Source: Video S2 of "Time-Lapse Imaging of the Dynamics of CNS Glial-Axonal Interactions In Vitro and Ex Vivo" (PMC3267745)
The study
The authors film fluorescently labelled mouse glial cells with axons, in spinal cord cultures that form myelin and in explanted spinal cords after cell transplantation, to follow the stages of myelination.

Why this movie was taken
It lets several kinds of cell interaction be watched at once, at a culture age (day 27 in vitro) when myelin-like sheaths are forming. The culture is a mix of wild-type and beta-actin-GFP mouse cells, with added neurosphere cells: some carry GFP in the cytoplasm (strong green), others are wild type infected with a lentivirus encoding dsRed and GFP (red, with a much weaker green). The paper calls the strongly green cells in contact with a neurite bundle oligodendrocyte-like, from their shape only; neurites have no separate stain. Single-panel widefield time-lapse, one frame every 5 min for 16 h. Scale bar 10 µm; no printed clock. The stated objective differs within the paper (60× or 40×).

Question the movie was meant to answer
How do the labelled cells behave over hours, in relation to the neurites and to one another, and do their position, shape or contacts change?

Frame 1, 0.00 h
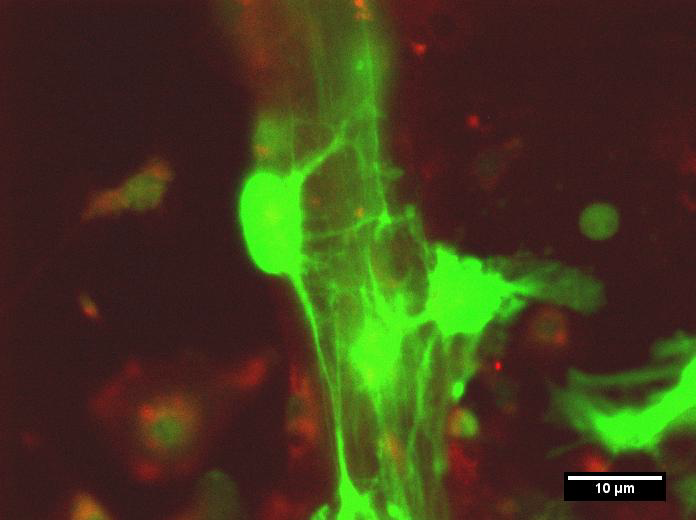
The system is a rebuilt piece of central nervous tissue: spinal cord neurites gathered into a bundle, with glia living on and around it. In the CNS, an oligodendrocyte extends several processes, tests axons with them, and keeps and wraps some of those contacts to make myelin, while precursors, astrocytes and microglia move or remodel nearby. At day 27 some cells in such cultures already form myelin-like sheaths, so the film asks which contacts are stable and which cells still explore.

At the start, an oligodendrocyte-like cell sits against the flank of the bundle, its smooth oval soma about 11 µm long. It sends one process obliquely onto the bundle, a long one down along it, and finer branches across it. The neurites are unstained, so the bundle is inferred from the parallel GFP-filled processes following it. Cytoplasmic GFP shows cell shape, but cannot tell a wrapped sheath from a process lying alongside an axon.

Two more irregular GFP-rich cells lie on the bundle, close enough to touch or overlap, and another spreads broad extensions off it. The dsRed-expressing cells lie mostly away from the bundle, including a small elongated one separated from the oval soma by open space. Its type is unknown, and one frame cannot show whether it moves.

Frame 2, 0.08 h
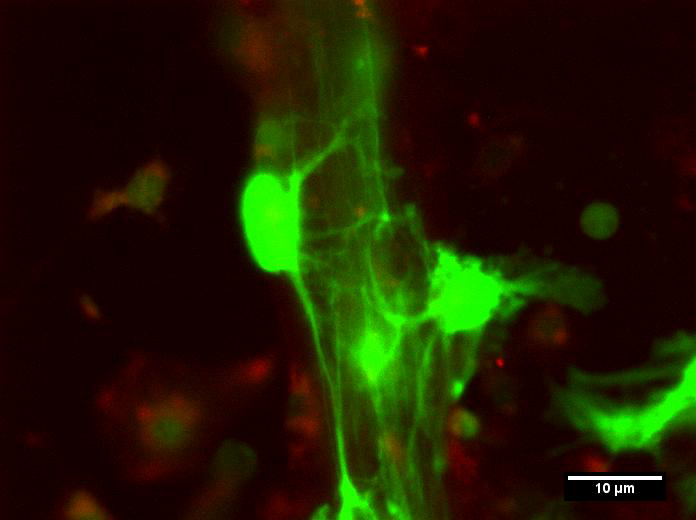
Over five minutes the oligodendrocyte-like cell holds its contacts while smaller cells around it reshape. Its oblique, long and cross-bundle processes keep their courses, which suggests adhesions that persist on this timescale, though not that any axon is wrapped.

On the bundle, the central GFP-filled cell now looks compact and diamond-shaped, and its link to the ruffled neighbour resolves into narrow strands. It may have drawn in a thin sheet of cytoplasm by actin-based contraction, but the whole image is darker, and lower gain or a small focus shift would also trim its blurred margin, so retraction is unproven.

Off the bundle, the small dsRed-expressing cell has a shorter, blunter tail and a narrower waist, consistent with cytoskeletal remodelling in a motile cell. Nearer the bundle's lower flank, a faint GFP-containing cell has extended or shifted about 3 µm and trails a tail, quick enough to suggest active movement; its type is unknown.

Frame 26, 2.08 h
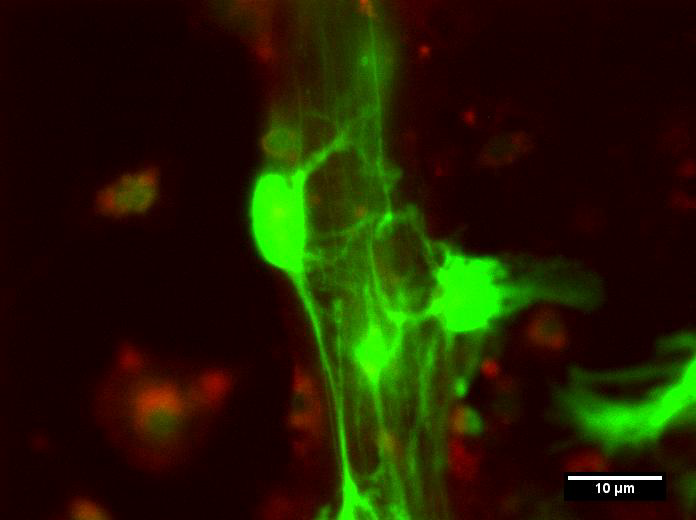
The dsRed-expressing cells explore by extending and withdrawing processes, while the oligodendrocyte-like cell keeps its three sets of contacts for two hours, which favours durable adhesion but still not wrapping.

The large dsRed-expressing cell beside the lower bundle is the most active. It extends a process toward the bundle, then pulls it back by several micrometres. Meanwhile it sends a thin process away from the bundle that reaches a small labelled fragment by 1.6 h; within five minutes the fragment is no longer distinct, and the process then shortens to a blunt knob. Pickup and engulfment, as microglia and astrocytes can do (PMC9592609), is plausible, though the fragment could have merged or detached.

Beyond the bundle, a smooth GFP-filled sphere about 3.5 µm across loses all its GFP between 0.42 and 0.5 h, while a faint disc in the dsRed channel stays in the same place. Its membrane probably failed and let soluble GFP escape, since a drifting body would have taken the disc with it.

The small dsRed-expressing cell shortens, re-extends and finally absorbs its tail, its body shifting slightly toward it, so this may have been a leading process. The faint GFP-containing cell I called motile vanishes within twenty minutes, so it may simply have been loose and drifting.

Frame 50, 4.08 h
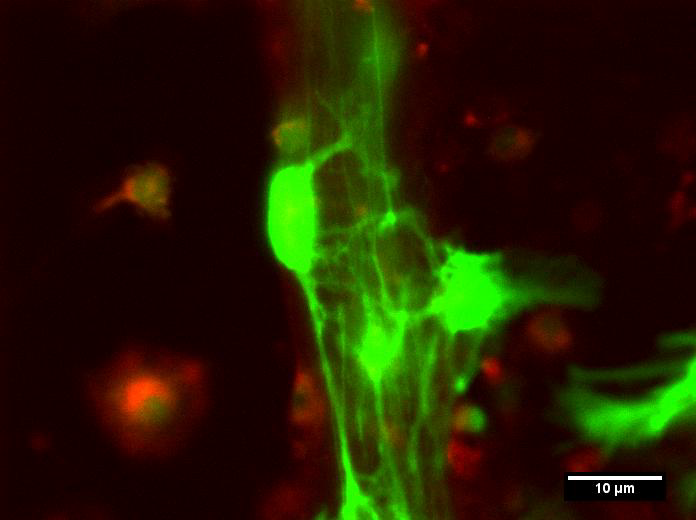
The oligodendrocyte-like cell keeps its contacts while its soma moves about 1.5 µm toward the bundle. Its long process pivots around a fixed far end and its oblique process looks shorter, as expected if process tension draws the soma in. However, the small cell just above moves with it, so this flank of the bundle may be tightening or shifting as a whole.

The small dsRed-expressing cell regrows its tail by 2.4 h. Its body then moves about 2 µm toward the bundle, mostly after 3.4 h, while the tail tip stays put and the tail thins. This looks like a rear adhesion holding as the body pulls away, so my suggestion of a leading process is weakened.

The large dsRed-expressing cell withdraws its lobes and rounds up, its dsRed gathering beside the central GFP-containing region. That region is probably the nucleus, which small GFP enters more easily than the larger dsRed assembly, and the dsRed probably brightens because cytoplasm thickens there. An out-of-focus dsRed-expressing cell, present at the upper bundle since the start, repeatedly spreads a lobe over its flank and draws back, then leaves the field between 3.2 and 3.6 h. It explores this flank for hours without settling.

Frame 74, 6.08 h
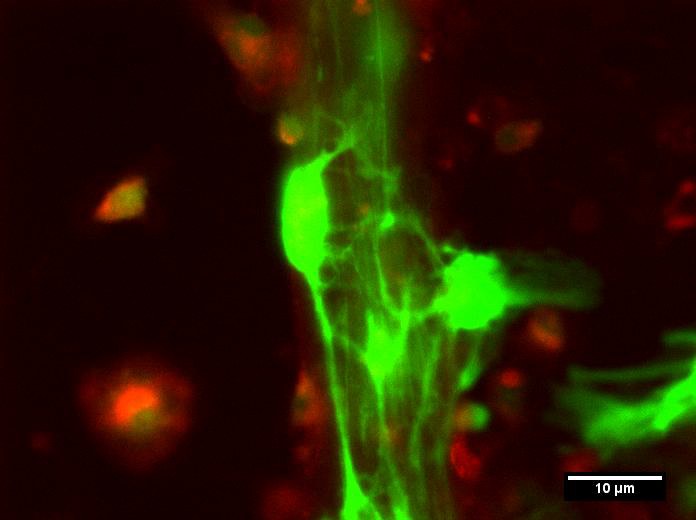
The oligodendrocyte-like cell moves its soma about another 1.5 µm toward the bundle, probably by shortening its anchored processes. The far end of its long process stays put while the process straightens, the oblique process shortens, and some cross-bundle branches curl close to the soma. The small cell above no longer moves along, and the other bundle cells barely shift, which favours the soma being drawn in over the earlier idea of the whole flank tightening.

The small dsRed-expressing cell reverses: by 4.4 h its body has returned about 1.5 µm toward its tail, then it creeps further while sending out and withdrawing short processes on the bundle side. The tail-side adhesion seems to have outlasted the forward one, so my "rear adhesion" was an anchor, not the rear of a migrating cell.

A dsRed-expressing cell re-appears at the field edge by 4.4 h, probably the same one that left the upper bundle about an hour earlier. It lingers, then advances about 4 µm toward the upper bundle after 5.75 h, with a lobe leading. It is out of focus, so contact is uncertain.

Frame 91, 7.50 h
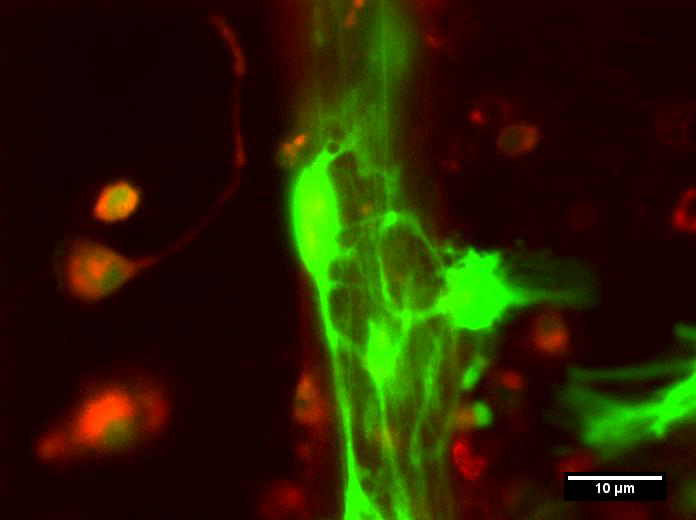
The dsRed-expressing cell that was approaching the upper bundle now migrates past it, its body covering about 35 µm in 1.4 h. A thin ruffled lamella stays at its front, while behind it pays out a process about 30 µm long that keeps to the path the body took. The far end of this process barely moves, so rear adhesions probably hold while actin-driven protrusion advances the front and cytoplasm flows into the body. The cell skims the small cell above the oligodendrocyte-like soma, then comes within a few micrometres of that soma before turning away at about 7 h. Contact avoidance or a substrate cue could explain the turn.

The small cell it skimmed then changes: between about 7.0 and 7.2 h its rounded body splits into a dim GFP-containing part and a compact knob rich in dsRed. Fragmentation of a declining cell would look like this, but local remodelling is possible and nothing shows that the migrant caused it.

The small dsRed-expressing cell off the bundle absorbs its tail and rounds up, starting before the migrant passes close by.

The large dsRed-expressing cell regrows a process away from the bundle and joins another labelled fragment. This could be pickup again, or reconnection with its own remnant.

The oligodendrocyte-like soma moves about 1 µm further inward, its long process straighter, extending the earlier pull.

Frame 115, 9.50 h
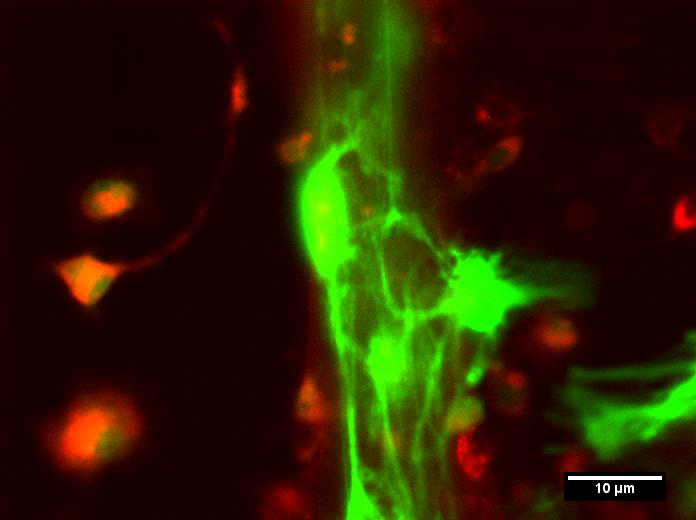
The migrating dsRed-expressing cell stalls. Its front lamella is gone by about 7.7 h, short corner protrusions come and go without pulling it forward, and its body becomes a compact triangle that moves only about 1 µm. The trailing process keeps its far end and its connection to the body, while its kink relaxes into a smoother arc, as if a middle adhesion has let go. Swellings appear and shift along it, and the most distant moves about 3 µm bodyward, probably as cytoplasm or organelles redistribute.

The large dsRed-expressing cell draws in its knobbed process by about 8.8 h and rounds up, so the joined material is retained rather than dropped; its origin remains unresolved. Across the bundle, a rounded dsRed-expressing cell elongates after 9.2 h, with a thin tail toward the bundle.

The oligodendrocyte-like soma moves roughly another 1 µm inward and its long process stays anchored. Its short loops become less distinct as the facing edge roughens, suggesting local branch remodelling. The central GFP-filled cell broadens and rounds.

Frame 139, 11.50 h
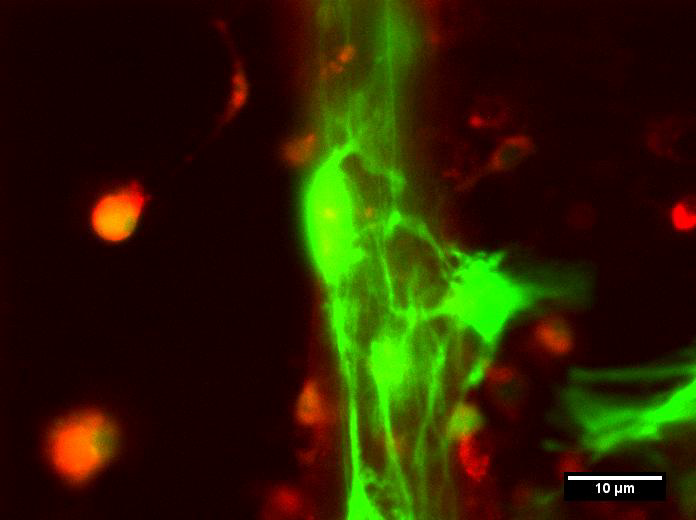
The small dsRed-expressing cell appears to burst, and the migrant then moves onto its remains. Between 10.33 and 10.42 h, a single five-minute interval, the neighbour loses all its GFP but keeps dsRed, which forms a hollow rim about 7 µm across with a dense mass facing the migrant. Sudden loss of soluble protein from a ballooned cell fits membrane rupture, as in lytic death of macrophages (PMC6294780). The migrant gains no matching GFP, which argues against fusion or whole-cell engulfment at that moment, and a bleb would not explain the neighbour's loss. The neighbour's earlier rounding may therefore have been decline.

The migrant, which had compacted, is just short of or at contact when the GFP disappears, so it could have responded to the death or contributed to it. It lunges about 4 µm to meet the dense dsRed by 10.5 h, holds, then sends a GFP-filled lobe into the shrinking rim and advances about another 4 µm by 11.5 h. One round cell remains visible, capped with dsRed. Scavenging is plausible, but uptake is not resolved.

The migrant's trailing process straightens and thins as the body moves. Its far end holds, but a visible gap near the body leaves it either severed or too thin to see.

The oligodendrocyte-like cell keeps its main contacts through this, its soma shifting only about 0.5 µm inward, so its adhesions remain durable.

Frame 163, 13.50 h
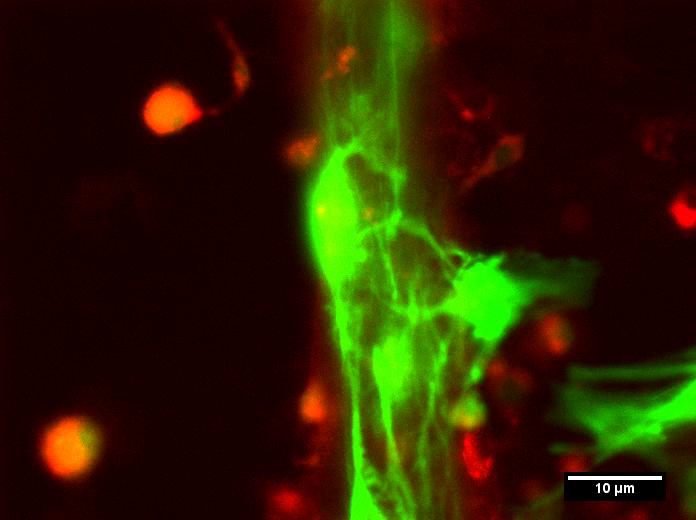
The migrating dsRed-expressing cell reverses and is drawn back along its own trailing process. Its rounded body covers about 13 µm toward the process's anchored far end, slowly at first and fastest between about 12.2 and 13.2 h. It shows no broad lamella; instead dsRed gathers in a short cone facing the process, and the thread between them shortens while the far end holds. Contraction or elastic recoil of the process, with its cytoplasm taken into the body, fits better than lamella-driven crawling. A beaded thread spans the earlier gap by 11.8 h, so the process was probably too thin to see rather than severed. Its beading and the round body could also mean stress, but neither proves that the cell is dying.

As it leaves, the burst neighbour's site is not empty: a faint patch of dsRed about 9 µm wide stays centred there, without GFP. The migrant therefore did not clear all of the remains, although the dense dsRed mass is gone from the spot and may have been carried off or dispersed.

The large dsRed-expressing cell becomes rounder and looks smaller, through compaction, sharper focus or both. The oligodendrocyte-like cell keeps its main contacts while its soma shifts inward by another 0.5–0.8 µm, continuing the slow pull toward the bundle.

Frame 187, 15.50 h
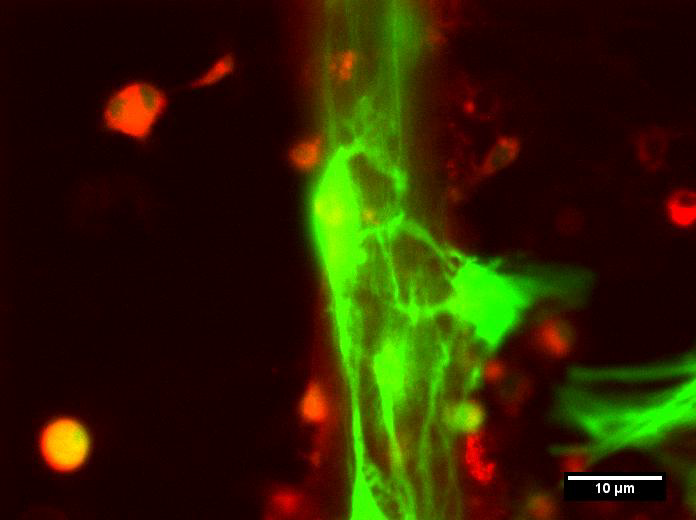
The migrating dsRed-expressing cell's long-lived rear anchor slips. Between about 13.8 and 14.5 h the far end of its process slides about 3 µm, probably because adhesions there release while the process is under tension. The end then largely holds again, because the body moves about 4 µm away from the bundle, mostly after 14.5 h, and draws the connection into a thin thread rather than dragging the end along. This reverses the earlier recoil. The body also becomes broader and more angular, suggesting re-spreading. Two dsRed-poor areas grow clearer in it, but both contain as much GFP as the cytoplasm around them. Vacuoles or unlabelled engulfed material would be expected to lack GFP, so a folded nucleus, or two nuclei, revealed by flattening is likelier. The renewed movement weakens the idea that this cell was dying.

The large dsRed-expressing cell shrinks to a smooth sphere about 5 µm wide, its GFP and dsRed now overlapping almost throughout. This suggests condensation, perhaps early death, although focus may contribute.

The oligodendrocyte-like cell keeps its main contacts, its soma shifting at most about 0.5 µm. On the bundle, the central GFP-filled cell's link to the ruffled neighbour's branched strand fades almost into the surrounding signal, so that contact is probably thinning or letting go. The oligodendrocyte-like cell's attachment, stable for more than 15 hours, contrasts with this turnover, but still cannot establish wrapping.

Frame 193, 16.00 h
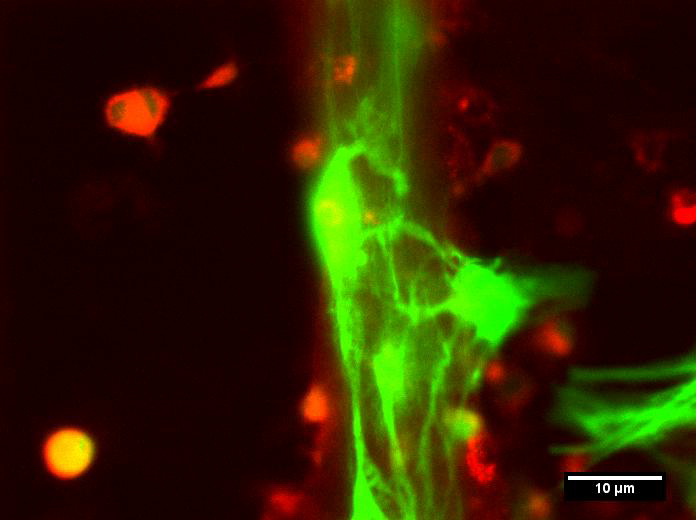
The migrating dsRed-expressing cell probes locally rather than travelling. Its underside sharpens into a point 1–2 µm long by about 15.7 h, then flattens again by 15.83 h, so a protrusion probably formed but failed to make an adhesion that could pull the body; a fainter tip shows there again at 16 h. The cell remains angular and its body hardly moves, supporting re-spreading over death. Its two dsRed-poor regions persist and still contain GFP, as nuclear regions would. Meanwhile the far swelling of its process draws in slightly at its body-facing end and the connecting thread becomes almost too faint to follow, perhaps thinning toward separation.

The large dsRed-expressing cell stays a smooth sphere and shifts about 1 µm without any protrusion, suggesting weak attachment and passive movement; death remains unproven.

The faint dsRed remains of the burst cell are still in place, so nothing has cleared them in about four hours of view.

The oligodendrocyte-like cell holds its soma and main contacts to the end. Stable glial contact has therefore coexisted with repeated exploration, retraction and loss of cells nearby, though wrapping was never shown.

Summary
Glia hold a spinal cord neurite bundle through adhesive processes, and cytoskeletal tension can reshape or move their bodies between those anchors. Throughout 0–16 h, the oligodendrocyte-like cell kept its main contacts while its soma moved about 7 µm toward and onto the bundle edge, mostly between 2 and 13.5 h. The bundle itself shifted about 2 µm, so most of this movement was the cell's own. Its finer branches remodelled, and the strand linking it with the ruffled GFP-filled neighbour became thicker.

The dsRed-expressing cells were less settled. One, probably the cell that had explored the upper bundle until about 3.5 h, re-appeared by 4.4 h, migrated about 35 µm past the bundle by 7.5 h and stalled. Its small neighbour lost all its GFP within five minutes at about 10.4 h, probably by bursting; the migrant moved onto the remains by 11.5 h, recoiled about 13 µm along its anchored process by 13.5 h, and then spread again, leaving a faint dsRed residue behind. The large dsRed-expressing cell extended and withdrew processes, picked up or rejoined fragments, and became a smooth sphere by 15.5 h. Attachment, exploration and cell loss therefore proceeded side by side.

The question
The movie partly answers it. It clearly shows that position, shape and contacts change, and that cells differ. Frames at 0, 4.08, 7.50 and 13.50 h show the oligodendrocyte-like soma nearing the bundle while its long process stays anchored; 13.50 and 16.00 h show it nearly settled. The central GFP-filled cell's link to the ruffled cell's branched strand fades after about 9.5 h and is almost lost in the surrounding signal by 15.5 h. Frames at 7.50, 13.50 and 16.00 h show the migrant pass, recoil and re-spread. Without a neurite stain or membrane detail, neither true contact nor wrapping can be confirmed. Cell types remain uncertain, and single examples cannot establish typical behaviour.

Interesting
First, the oligodendrocyte-like soma moves while its processes stay attached, so process tension may position the cell against axons. I am confident of the movement, but only moderately of the mechanism. Laser-cutting the long process or inhibiting myosin II, with neurites labelled, would test it.

Second, the small dsRed-expressing cell loses its GFP in one five-minute step, balloons into a dsRed rim, and only then is overrun by the migrant. A GFP-filled sphere across the bundle lost its GFP just as abruptly at about 0.5 h with no labelled cell visibly on it. Sudden loss of soluble protein fits lytic death (PMC6294780), and I am fairly confident of rupture; fusion is unlikely because the migrant gained no GFP. Whether the migrant caused the death or scavenged afterwards is open, and the persistent residue shows that clearance was incomplete. Faster imaging with a membrane-permeability dye, a lysosomal marker and confocal stacks would separate these options.

Third, the migrant returns along its own process without a broad lamella. A persistent rear anchor may store tension or guide a return route; it slips about 3 µm only later, at about 14 h. I am fairly confident of the recoil, less so of its cause. Severing the process would test tension, while actin and adhesion reporters would show whether contraction or adhesion release drives it.

